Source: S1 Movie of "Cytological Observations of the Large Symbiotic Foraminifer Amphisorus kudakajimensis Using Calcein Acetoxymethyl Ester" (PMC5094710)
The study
The authors test calcein AM as a dye for live confocal imaging of a large, single-celled reef foraminifer that has a disc-shaped, many-chambered shell (the test) and hosts dinoflagellate symbionts. They use it to look at the cytoplasm inside the test and at the reticulopodia, the threadlike pseudopodia that extend outside it.

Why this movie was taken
It is a low-magnification time-lapse of a living specimen with its reticulopodia spread on a glass-based dish under seawater. Specimens were collected from an Okinawan reef flat, kept unfed, and incubated in 10 µM calcein AM for 30 min. Green is calcein, released from the dye by esterases in living cytoplasm; red is autofluorescence of the symbiotic dinoflagellates. Single panel, inverted confocal microscope. The printed clock runs from 0 to about 6 min 33 s over 49 frames, on average about 8 s apart. Scale bar 500 µm.

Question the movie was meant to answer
How do the reticulopodia and the test of a living specimen behave on glass over several minutes, and how is the calcein signal distributed along the reticulopodia?

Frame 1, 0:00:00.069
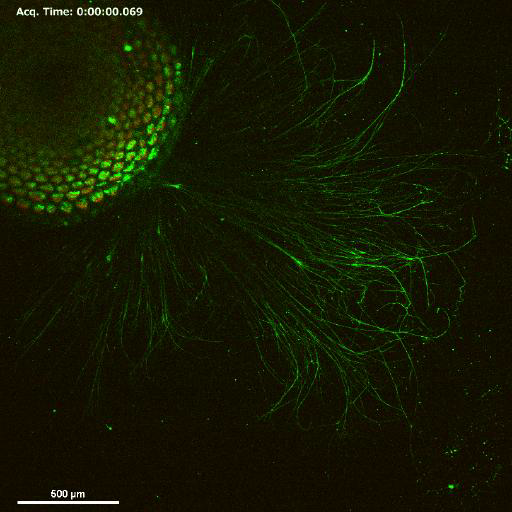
This is one giant cell, partly housed in a calcite disc divided into rings of small chamberlets. Its cytoplasm occupies the chamberlets along with dinoflagellate symbionts, and passes out through pores at the rim as reticulopodia. In other foraminifera these threads are built on microtubule bundles that carry organelles and membrane both ways, and that assemble and disassemble fast enough to extend, fuse or withdraw within minutes. They serve in attachment, locomotion and feeding. Esterases in living cytoplasm release calcein, so the dye shows where the cytoplasm lies and how much is in each stretch. The movie will test whether the net and the test move.

The cell is alive and well deployed. Calcein fills the outer chamberlets, intermixed with symbiont autofluorescence; the dim disc centre may be out of focus or shaded by calcite, so it need not be empty. The reticulopodia fan out as far as about 1.5 mm from the rim, so esterase-active cytoplasm reaches the far ends. Calcein is uneven along them, with fine threads, thicker bundles and bright swellings that are probably local cytoplasm accumulations. The bases look faint, probably because they leave the rim above the focal plane. Many distal threads curve or hook, but one frame cannot tell extension from withdrawal.

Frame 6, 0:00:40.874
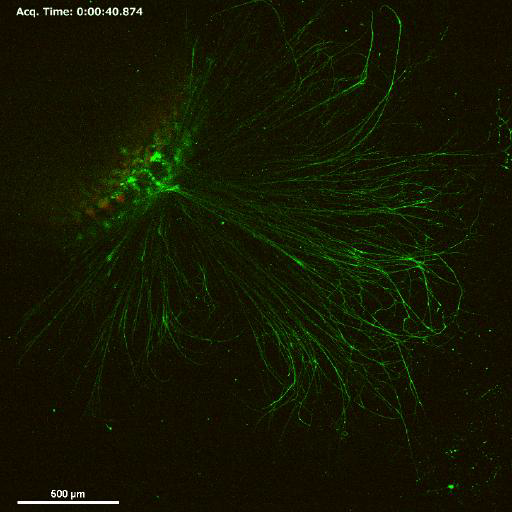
The cell is tilting its disc up onto its edge, probably by pulling on the reticulopodia anchored to the glass. The chamberlets far from the net drop out of focus steadily over about 40 s, while a short stretch of rim beside the reticulopodial hub stays sharp and exposes calcein-rich cytoplasm around dark, rounded gaps. A focus change is unlikely, because the distal threads stay sharp, so the test itself is rotating about that rim. The loss of calcein and symbiont signal there therefore does not mean the cytoplasm has withdrawn.

Most threads hold their courses, as anchors under load would, and their bases now show as they converge on the hub, supporting the earlier guess that they lay above the focal plane. The net also remodels: a beaded distal loop becomes a smoother arc, one outer thread curls at its tip, and several threads reach slightly farther. In other foraminifera, sliding and turnover of microtubule bundles are thought to contribute to such pulling and reshaping; this movie cannot show the motor.

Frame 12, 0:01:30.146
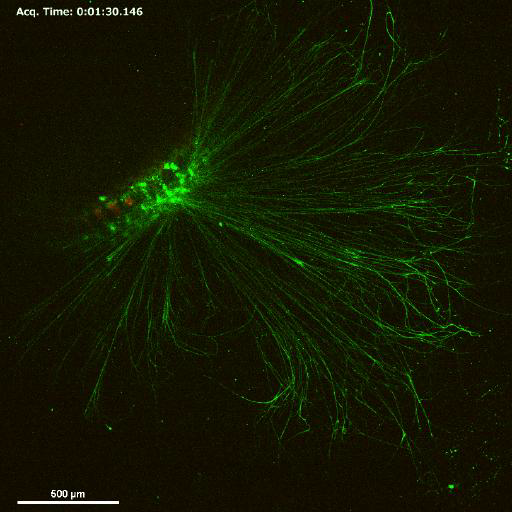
The cell is now hauling its upright test toward its net and swivelling it at the same time. In 49 s the chamber gap beside the hub advances about 75 µm (1.5 µm/s), but the symbiont clusters farther back along the rim only 40-45 µm (under 1 µm/s). The distance between gap and clusters does not change, so the test is rigid and its grounded edge has turned by about 8°, as if the pull is strongest at the hub end. Bright swellings along the threads stay fixed on the glass, so the whole field is not drifting, and reticulopodia anchored farther out are probably shortening or reeling in at their bases. The band of out-of-focus test narrows further, so tilting continues but is slowing.

Calcein brightens at the hub, and many straight threads now run into it. Cytoplasm may be gathering there, or the lowered rim may simply bring more of it into the focal plane. Straightness fits tension but does not measure it.

Pulling does not stop exploration. Late in the interval the large distal loop opens into angular strands with tips pointing outward, and other tips reach farther. Such rapid rerouting fits local detachment and microtubule remodelling, as known in other foraminifera, though neither is resolved here.

Compact calcein-bright bodies, up to about 45 µm long, show beside the rim and are elsewhere or gone 8 s later, so they are probably small motile organisms, not part of this cell.

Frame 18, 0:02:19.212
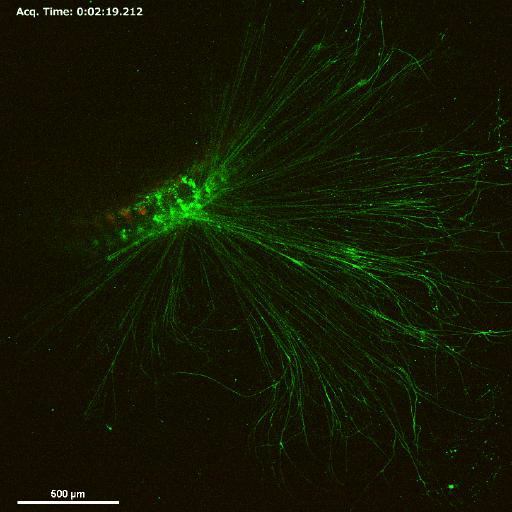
The cell is now crawling on its edge, and faster: the ring of cytoplasm around the dark chamber gap advances about 110 µm in 49 s, just over 2 µm/s, and the symbiont clusters behind it 70-80 µm, about 1.5 µm/s. For the first half the hub end still leads, swivelling the grounded edge by another 8-9°; then the trailing part catches up and the turning stops. The pull may be spreading over more bundles. The out-of-focus band stays narrow, so most of the work is now translation.

The net behaves as an anchored hauling system. Swellings along the forward threads barely move on the glass while the hub closes on them, so the stretch between them shortens, probably by reeling in or resorption at the base. At the trailing side, one bundle keeps its outer end fixed and runs along the rim into the hub, probably lengthening as the test moves away. Some rearward threads swing forward or vanish, as if released or drawn in.

Meanwhile a leading strand from the opened loop grows past the edge of view, at least 150 µm, so new footholds may be forming ahead. Calcein brightens in mid-thread bundles, suggesting local cytoplasm gathering or threads merging.

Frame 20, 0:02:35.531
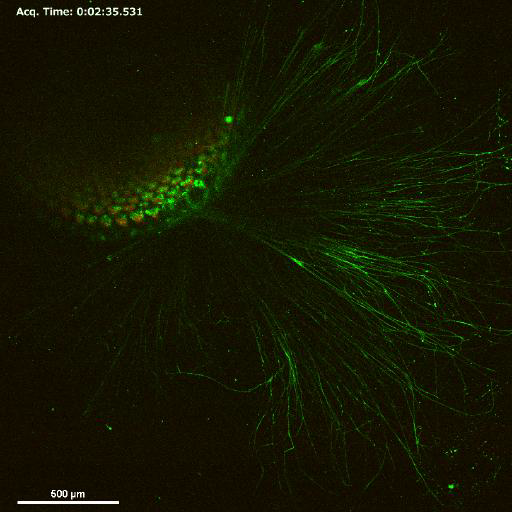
The cell has partly lost its upright posture: the test has probably rolled back toward the glass. After little change for about 8 s, several arcs of chamberlets return to focus within the next 8 s, whereas tilting up took about 40 s. That speed suggests a slip or sudden release of tension rather than active lowering. These chamberlets again show calcein-rich cytoplasm intermixed with symbionts, confirming that their earlier loss was optical. A round calcein-bright body beside the far end of the rim appears blurred first, then sharp; since such bodies have come and gone around the test before, it is probably a motile organism rather than a marker on the shell.

The hub and proximal threads dim together, probably because the rolling rim lifted them off the focal plane, rather than by cytoplasm draining in seconds. A small refocus could contribute, but dish-bound specks and distal threads stay sharp.

The anchors mostly hold: forward swellings do not move, while the dark chamber gap shifts another 50-70 µm forward, part of which may be rotation. Distal strands still bend and reroute.

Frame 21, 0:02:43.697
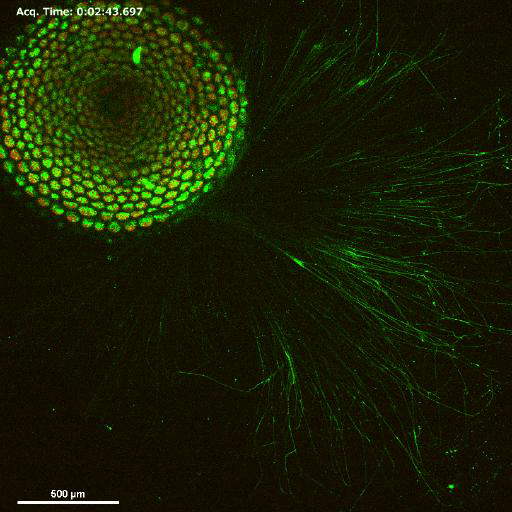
The cell has dropped flat onto its face, completing the roll that began one frame earlier. Nearly the whole 1.3 mm disc comes into focus within about 8 s, so its raised edge must have swung far faster than the 1-2 µm/s of hauling. That favours a passive fall of the heavy calcite test after supporting tension slackened or slipped, though the trigger is not visible.

The anchors survive. Forward swellings and distal strands barely move, and the net-facing rim lands close to where the hub stood, so most of the ground gained is probably kept. Threads near the rim and on the trailing side dim, perhaps lifted out of focus or slackened.

Outer chamberlets are packed with calcein-positive cytoplasm and symbionts, confirming that the cell stayed intact. Both signals fade toward the centre, fitting a recessed middle above the focal plane. A bright body now overlies inner chamberlets, well away from the rim where one lay 8 s earlier. The fall could have shifted it, but a motile organism under or on the disc fits the earlier changes of place better.

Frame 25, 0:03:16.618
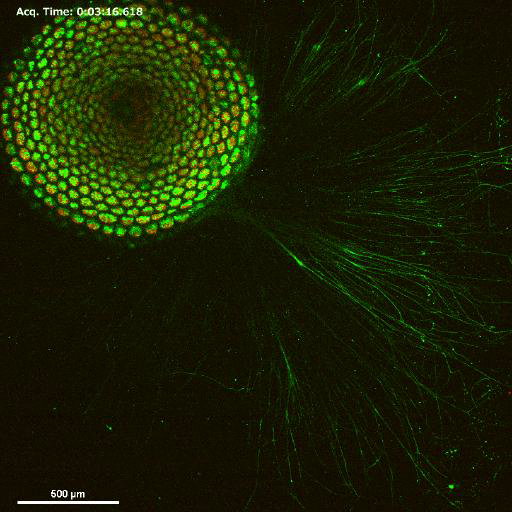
The cell keeps hauling itself toward its net while lying flat, so it does not need the upright posture to crawl. The whole disc shifts about 60-65 µm in 33 s, picking up from about 1.7 to just over 2 µm/s. It also turns by 4-5°, as the same chamberlets show at different points on the rim. This is opposite to the swivel it made while upright, so the line of pull now passes on the other side of the test's pivot. Uneven tension in bundles anchored to one side would do this. The forward swellings stay put, so the threads between them and the rim are still shortening.

The cell redistributes its net as it goes. Lateral and trailing strands dim, a bent strand loses its link to the neighbouring bundle, and calcein strengthens in a bundle running to the leading rim. Cytoplasm may be withdrawn from unloaded threads, though focus could contribute. A few forward strands reach farther and straighten.

Bright bodies jump among positions over the chamberlets, two show at once, and by the end none is clear, which strengthens the reading that they are small motile organisms.

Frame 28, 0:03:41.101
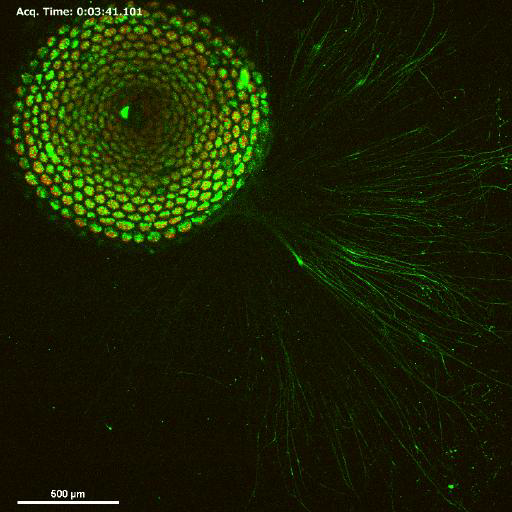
The cell keeps hauling its flat test toward the net at about 2 µm/s: the disc centre advances roughly 55 µm in 24 s. The disc also turns another 4° or so in the same sense, so the trailing rim swings round while the net-facing side moves less. An off-centre pull through the main bundle would produce this. Its bright swelling stays fixed on the glass and becomes a more compact knot as the rim closes in, suggesting that cytoplasm is collecting at a loaded anchor or branch point.

The trailing net is being given up. The bright bundle there loses its swelling and splays into finer threads over successive frames, and the lateral strand beside it fades. The cytoplasm has probably drained or redistributed as load left these threads, with microtubule bundles perhaps separating. The distal loop also breaks into short, beaded pieces.

Bright bodies again appear at changing places over the disc, sometimes several at once. This strengthens the motile-organism reading, although a fast swimmer could be captured more than once during a slow scan.

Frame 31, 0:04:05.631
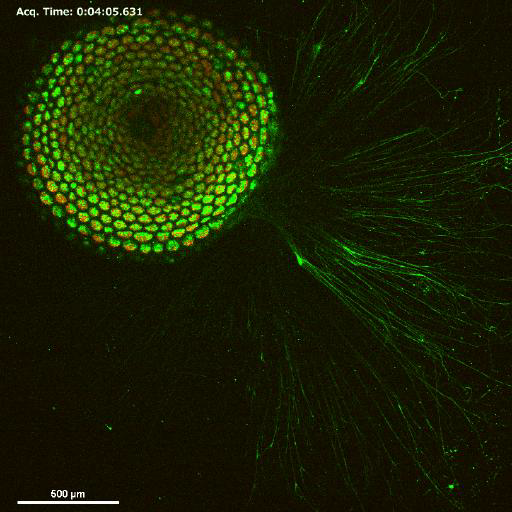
The cell keeps crawling toward its net with no sign of stalling, and late in the interval its far edge begins to lift slightly. The disc advances about 65 µm in 24 s, 2-3 µm/s, with the last step the longest. It also turns another 4-5° in the same sense, with trailing chamberlets sweeping farther than the centre. A persistent off-centre pull would explain both movements. In the last 8-16 s calcein and symbionts grow dimmer and less sharp in the chamberlets farthest from the net, while those on the leading side stay as bright or brighter. That one-sided change fits a small tilt better than lost cytoplasm, so the pull may be starting to lever the disc again.

The bright knot on the main bundle still holds its place, so the cord between it and the rim shortens. Just behind the knot that cord bends more steeply as the disc moves and turns, while threads beyond it brighten. Cytoplasm may be passing into the loaded bundle, though thread merging or focus could add to this.

Release continues behind: the isolated trailing thread, already fading, is almost gone by the end, a slow loss that fits drainage or withdrawal better than a sudden break. Nearby strands thin and shift sideways, leaving beaded fragments, while most forward strands keep their courses.

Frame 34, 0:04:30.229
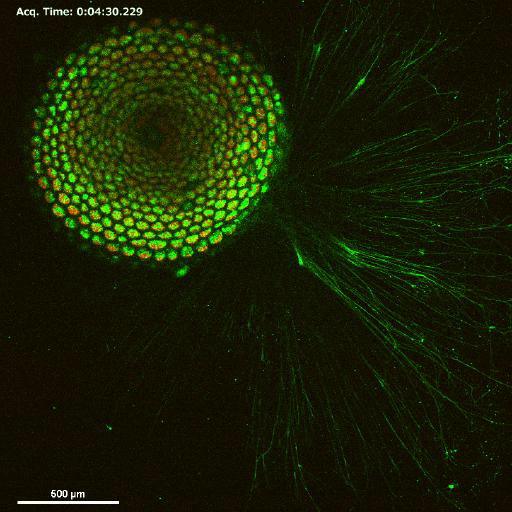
The cell keeps hauling itself toward its net at a steady pace, so the drive has neither stalled nor slipped. The disc centre advances about 60 µm in 25 s, again 2-3 µm/s, and the test turns another 3° in the same sense, as expected if the pull is still off-centre. Chamberlets farthest from the net soften a little more in the first 8 s and then hold that level, so the disc is no longer quite flat: the far edge has probably been raised slightly and kept there.

The knot on the main bundle barely moves on the glass while the rim closes on it, but it stretches into a tapered streak toward the cell. Cytoplasm is probably being drawn out along the loaded cord. Forward threads, including another bundle swelling, look longer and brighter, perhaps from added cytoplasm or from lying closer to focus.

Behind and beside the disc, faint straight threads show more clearly, so release there is not complete. One bright stretch appears nearer the cell than before, which could be inward transport, although its identity between frames is uncertain.

A bright body, last seen over the test, now lies just outside the rim, further supporting a separate swimmer.

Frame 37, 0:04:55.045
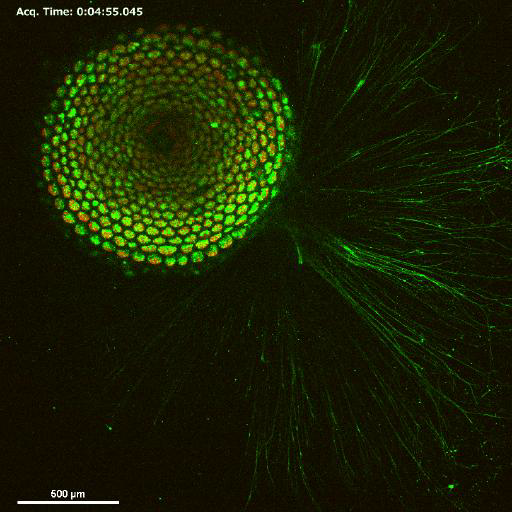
The cell keeps crawling toward its net, and the load on its anchors now appears to be shifting between bundles. The disc advances about 50-55 µm in 25 s, just over 2 µm/s, without a slip. Turning nearly stops, at about 1°, so the pull may be less off-centre than before. The farthest chamberlets stay slightly soft, neither sharper nor dimmer, so the small lift of that edge is being held.

The tapered knot on the main bundle stays at the same spot on the glass, but late in the interval it thins and loses calcein, and the threads beyond it dim and no longer clearly join it. The neighbouring forward bundle remains bright, with clearer strands extending outward from its swelling. Cytoplasm has probably been drawn from the spent anchor, some perhaps into the test and some into this bundle, though slight lifting from focus could also dim it.

Faint straight threads persist on the trailing side, so the cell still keeps a broad, sparse hold there.

The bright body beyond the rim disappears, and one over the inner chamberlets changes position against them, again suggesting a separate organism.

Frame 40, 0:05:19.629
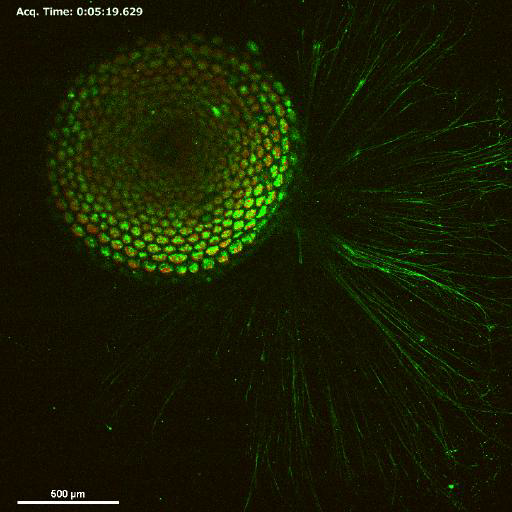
The cell is starting to tip its disc up strongly again, with the net-facing rim as the hinge. It first crawls on with its far edge only slightly raised. About 16 s before the end calcein and symbiont signals begin to fade on the far and trailing sides, and in the last 8 s they drop sharply there and over the middle. Chamberlets nearest the net stay sharp, as do the distal threads, so a tilt is more likely than refocusing or cytoplasm loss. Tension has probably built up until the pull at the rim exceeds what sliding relieves, levering the far edge off the glass as at the start.

Hauling continues: the disc centre advances about 50 µm in 25 s, near 2 µm/s, and in-focus rim chamberlets 50-70 µm, the spread coming from renewed turning of about 3°. The former knot thins to a faint straight cord in place, while the bright neighbouring bundle holds its position, fitting the load shift inferred earlier.

Bright bodies reappear in new places; one stays distinct over blurred chamberlets, so it may be a swimmer in the gap beneath the test.

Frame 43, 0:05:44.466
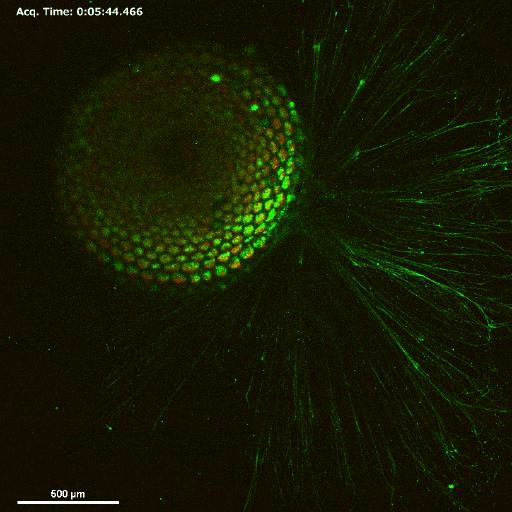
The cell is levering its disc up again, but not smoothly. The far chamberlets first sharpen slightly, as if the test settled back, then fade over the next 16 s until the middle and far side are barely resolved. Sharp chamberlets are now confined mainly to the net-facing rim, and distal threads stay in focus, so this supports tilting over cytoplasm loss. The outline is still broad and nearly round, so the lift remains modest.

Hauling does not pause: rim chamberlets advance about 55-60 µm in 25 s, still just over 2 µm/s. Lifting and translation probably draw on the same anchored pull.

Forward anchors hold their places, but calcein shifts within the net. The main bright bundle dims near the cell while its outer stretch and distal branch point brighten, as does a knot on the neighbouring bundle. Outward cytoplasmic flow or thread merging could do this; proximal threads lifting from focus may contribute.

Two compact bright bodies appear sharp over blurred chamberlets, again fitting separate swimmers beneath the test.

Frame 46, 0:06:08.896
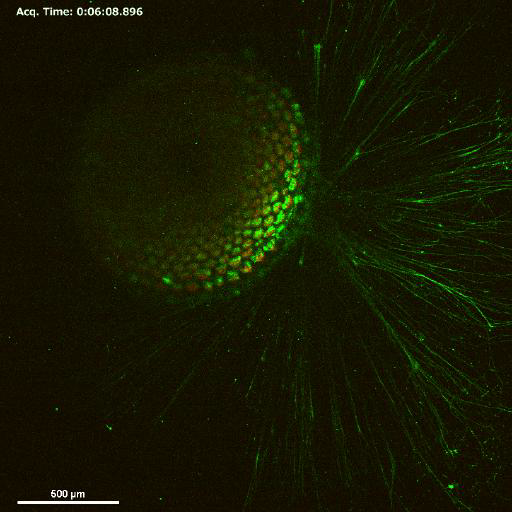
The cell keeps levering its disc up, this time without a backward settling. Chamberlets on the far side fade at each step until they are almost lost, and the sharp band contracts toward the net-facing rim, where calcein and symbionts remain bright. Tilting again explains this better than cytoplasm loss. The pull now seems to go into lifting as well as hauling, and anchors that hold would let it do both.

Hauling slows little, if at all: net-facing rim chamberlets advance about 50 µm in 24 s, roughly 2 µm/s. Chamberlets toward the trailing side move nearer 65 µm, and those at the opposite end of the sharp arc only about 25 µm, so the test is probably still turning as it tilts.

Swellings along the forward threads stay fixed on the glass. Several strands running to them look straighter and brighter, while the main bundle dims, fitting a continued shift of load or cytoplasm between bundles. The two bright bodies over the test leave their places within 16 s, again like swimmers.

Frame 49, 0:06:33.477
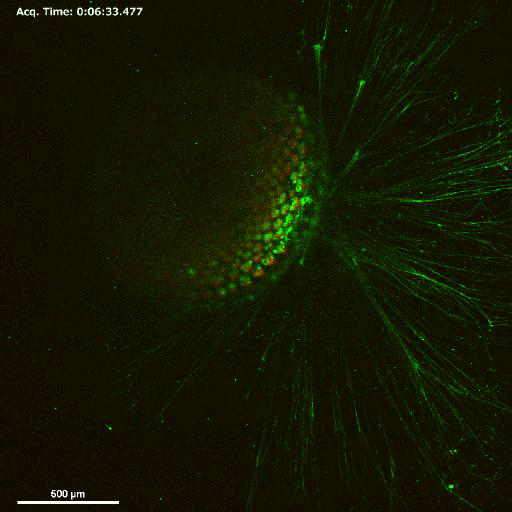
The cell is rearing its disc back toward the edge-on posture it held earlier, and the movie ends before it gets there. Far chamberlets disappear and the sharp band narrows further, while calcein-rich cytoplasm becomes visible beyond the net-facing rim around a dark, rounded gap, as during the first tilt. The rim is probably rolling down onto the glass and bringing the reticulopodial hub toward focus.

Hauling does not slow as the disc rises: the same parts of the rim advance as far as in the preceding interval, about 30-50 µm in 25 s facing the net and 60-80 µm toward the trailing side, near 2 µm/s overall. The difference between them is continued turning, about 3°. The anchored pull therefore seems able to lift and drag together, with no visible trade-off.

Forward swellings stay fixed on the glass, and threads between several of them and the hub show more continuously, from tension, added cytoplasm or better focus. Over the movie, calcein stays patchy, concentrated in bundles and knots, while the cell alternates tilting, dropping and crawling on one anchored, continually remodelled net.

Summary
The cell hauls its heavy calcite test with reticulopodia gripping the glass. In other foraminifera, microtubules in such threads power their movement and carry organelles both ways (PMC10361809). Calcein here shows where cytoplasm lies but not the motor. At 0:00 the disc was already partly tilted. By 1:30 the cell had levered it nearly onto its edge and was pulling it toward the net at 1-1.5 µm/s, then about 2 µm/s, swivelling it by about 17° until 2:11. Between 2:27 and 2:44 the test fell flat, too fast for hauling, probably after tension slipped. The anchors held, and the cell kept crawling at 2-3 µm/s while turning the opposite way, nearly 30° by the end. The far edge lifted slightly around 4:00-4:14 and held there until 5:03; from 5:11 the disc tilted strongly, still advancing at about 2 µm/s, and the movie ends before it is edge-on. Its net-facing rim gained roughly 0.7 mm overall. Meanwhile the net changed continually: trailing threads faded or were lost, some faint threads later showed there, and forward strands lengthened and rerouted.

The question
The movie answers the behaviour part clearly: the test tilts, falls, translates and rotates (0:00, 2:35, 2:44, 3:41, 5:19, 6:33), while swellings on forward threads stay fixed to the glass (the main knot within about 10 µm) and the rim closes on them. The net remodels within seconds to minutes.

It answers the calcein part only partly. Signal reaches distal threads but is uneven: thin threads are faint, whereas bundles, branch points and knots are bright. The main knot compacts by 3:41, is brightest near 4:10, parts from its outer threads by 4:55, has lost about three quarters of its brightness by 5:28, and lies beside the rim by 6:33. At this magnification, with focus and perhaps bleaching changing brightness, cytoplasmic flow, thread merging and lifting cannot be separated. One specimen cannot show how typical this is.

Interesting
1. The cell tilts, drops and tilts again, yet advances at about the same 2 µm/s whether flat or rising. That is faster than the 2-4 mm/h (0.6-1.1 µm/s) reported for the small mudflat species Haynesina germanica on glass (PMC7889916). Lifting may reflect tension building at the rim, released by a slip. The motion is well supported, the mechanism moderately. Side-view imaging, or severing forward bundles by laser, would test it: cutting under tension should make the disc drop.

2. Forward knots stay put, and the main one loses calcein and its outer threads as the rim nears. Knots may be adhesion sites whose cytoplasm is recovered for use elsewhere. Fixed position is clear; adhesion and recycling are guesses. Contact-sensitive imaging, traction-force measurements and photobleaching or photoactivation in single bundles, with z-stacks, would test this.

3. Calcein-bright bodies jump between positions over the disc and sometimes appear beyond its rim. They are probably small swimmers that took up the dye, perhaps living beneath the test. I am fairly confident that they move independently, but not of their identity or relationship to the host. Faster imaging, followed by isolation and sequencing, would tell.

